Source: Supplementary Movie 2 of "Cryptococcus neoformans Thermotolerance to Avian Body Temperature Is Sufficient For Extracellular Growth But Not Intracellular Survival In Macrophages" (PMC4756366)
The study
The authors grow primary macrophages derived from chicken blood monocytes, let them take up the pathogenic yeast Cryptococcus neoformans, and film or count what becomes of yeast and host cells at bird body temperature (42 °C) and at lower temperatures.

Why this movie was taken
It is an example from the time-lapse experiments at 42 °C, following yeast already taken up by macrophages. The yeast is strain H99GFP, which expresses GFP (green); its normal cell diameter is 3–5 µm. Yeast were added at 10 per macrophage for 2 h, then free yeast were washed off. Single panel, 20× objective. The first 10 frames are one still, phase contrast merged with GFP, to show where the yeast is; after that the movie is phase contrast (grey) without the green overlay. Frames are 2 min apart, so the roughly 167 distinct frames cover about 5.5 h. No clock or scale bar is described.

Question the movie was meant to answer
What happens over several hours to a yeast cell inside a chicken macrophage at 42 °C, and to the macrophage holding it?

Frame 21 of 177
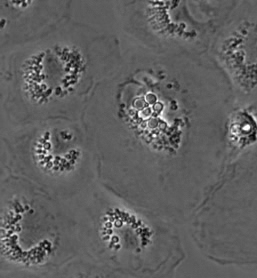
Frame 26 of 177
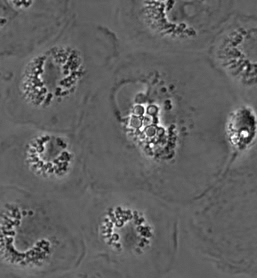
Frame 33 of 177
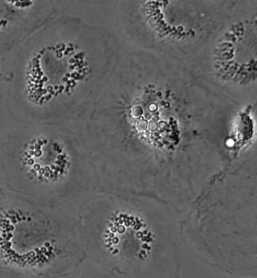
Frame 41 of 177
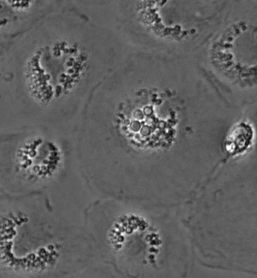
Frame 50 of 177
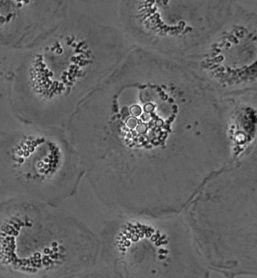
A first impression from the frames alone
A large clear vacuole fills and empties three times, the last time abruptly and without releasing the yeast. Seen: a clear, round compartment enlarges and vanishes by about frame 33, again between about 46 and 59, and a third time from about 61 to 82. The last inflation is slow and the collapse takes about one 2-min step, while the yeast pressed against it stays inside. Inference: repeated fluid accumulation with sudden discharge, by fusion with the plasma membrane or internal rupture. Similar cycles were not evident in the other cells in view, which raises a link to infection, but this is one cell. It also suggests that bulk fluid release and yeast release are separable.

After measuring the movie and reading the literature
Fluid spaces swell and vanish before yeast escapes
In one yeast-carrying chicken macrophage, clear spaces swelled next to the yeast three times in about two hours, two of them vanishing within two to four minutes, while the yeast stayed inside for almost three more hours; what the spaces are and where their contents went was not tested.

What cannot be tested comes first. With one phase-contrast plane and no dye, the movie cannot show whether the clear spaces are closed vacuoles, what fills them, or whether they empty outward, inward or by flattening.

What is seen is narrower than the first reader's claim. In one yeast-bearing macrophage, clear spaces swell three times, but not in one place: two open above and left of the yeast and the third on its other side. The first grows from about frame 17 to 30 and is gone by 32. The second appears near 43-44, peaks near 49 and declines until 58. The third grows from about 64 to 77-79, to about six yeast profiles, and is gone at 81. Two of three losses are abrupt, the first as much as the last.

The third loss coincides with field-wide blur. In its favour, the first space vanishes in sharp focus, and the two strongest inward movements of this cell's granules fall at steps 32->33 and 80->81, without contraction in neighbours at 81. Against it, the first of those peaks comes one step late, the second space gives no signal, and neighbours show equally large isolated peaks at other times.

The yeast, followed by eye, stays inside through all three episodes. Frames 83-130 are too blurred for an unbroken track, but Fig. 4b shows GFP in this cell at 4 h and 5 h, with release just afterwards. Loss of the space and release of the yeast are therefore separate in time in this cell.

An infection link is not established. One of two yeast-bearing cells cycles. The other, missed by the first reader, shows one clear space after expelling its yeast at frame 62. None of six neighbours without visible GFP yeast shows such a space, though several are partly out of view. Macrophages in the isolation figure are also full of large vacuoles. The four other movies show no cycling but are not fair tests: different temperature or hourly frames.

The likeliest account is successive macropinosomes or swollen endosomes; emptying of the yeast's phagosome is the main rival. The nearest paper opened, PMC1988836, reports massive vacuoles after extrusion of Cryptococcus in mouse macrophages; PMC2920849 reports loss of phagosome contents before expulsion. The source paper does not mention these episodes: all five figures were opened, and Fig. 4b starts after them. What remains is one cell's recurrence before expulsion: a modest case of a known kind.

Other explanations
1. The yeast's own phagosome swells and empties while keeping the yeast (about 20%). For: the yeast lies against all three spaces and C opens from its halo; dextran loss from Cryptococcus phagosomes without immediate expulsion is published (PMC2920849). Against: A and B lie on the other side from C, and a bright border separates the yeast from the space in most frames.
2. Cytoplasmic fold, thin region or nuclear area read as a vacuole (about 12%). For: single plane, faint edges of A, and another clear area at the cell's right in f12-58 of uncertain nature. Against: C has a complete smooth outline and displaces granules and a grey nucleus-like area.
3. Focus drift makes C vanish (about 5% as the whole cause for C). For: field-wide blur at f79-83. Against: granule closure only in this cell; A vanishes in sharp focus.
4. Vacuolation from culture, donor, 42 C or light, without any role of yeast. This overlaps with the main reading and is not excluded; Fig. 1c supports it for large vacuoles, while 0 of 6 neighbours argues weakly against it.

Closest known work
Nearest, opened: PMC1988836 (Alvarez & Casadevall 2007; passages). Massive vacuoles, up to 10-15 um, form in mouse macrophages after extrusion of many Cryptococcus, not in uninfected or bead-fed cells. Same: a large clear vacuole in a macrophage that holds or held Cryptococcus; the right-edge cell matches in order (expulsion, then space). Differs: in the central cell the spaces come before expulsion, recur, and two vanish in minutes.
Opened: PMC2920849 (Johnston & May 2010; passages). Phagosomes lose dextran and show repeated actin flashes; expulsion is by fusion with the plasma membrane. Same: loss of compartment contents with yeast retained. Differs: dye and actin, not visible swelling and collapse.
Abstract openings only: PMC9203271 and PMC9630563, macropinosome shrinkage and break-up in immune cells.
Opened by keyword search, no match: PMC9302974.
Left as new: one cell's recurrence of large spaces before expulsion, in a bird macrophage.

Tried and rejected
- First ray-cast contour leaked on A and B; replaced. Outputs at f31-35 for A and at f42 and f60 for B are not a vacuole. Areas are approximate (no repeat tracing was done).
- Radial-striation score meant to capture spoke-like lines at f33-34 peaked at f91-99, so those lines are not claimed.
- Threshold segmentation of the right-edge space failed. The yeast rim fit also jumped at f74 and f77 (140 and 137 px2) and those values were not used.
- Flow test: weakened by late timing for A, no signal for B, and isolated peaks in neighbours.
- Duplicates and drift: frames 1-11 are one still; no repeated frames were seen in f12-169, where the printout ends; shifts about 2 px at most.
- Micron scale from Fig. 4b not used: its bar makes this yeast about 10 um, above most of the plotted sizes in Fig. 5.

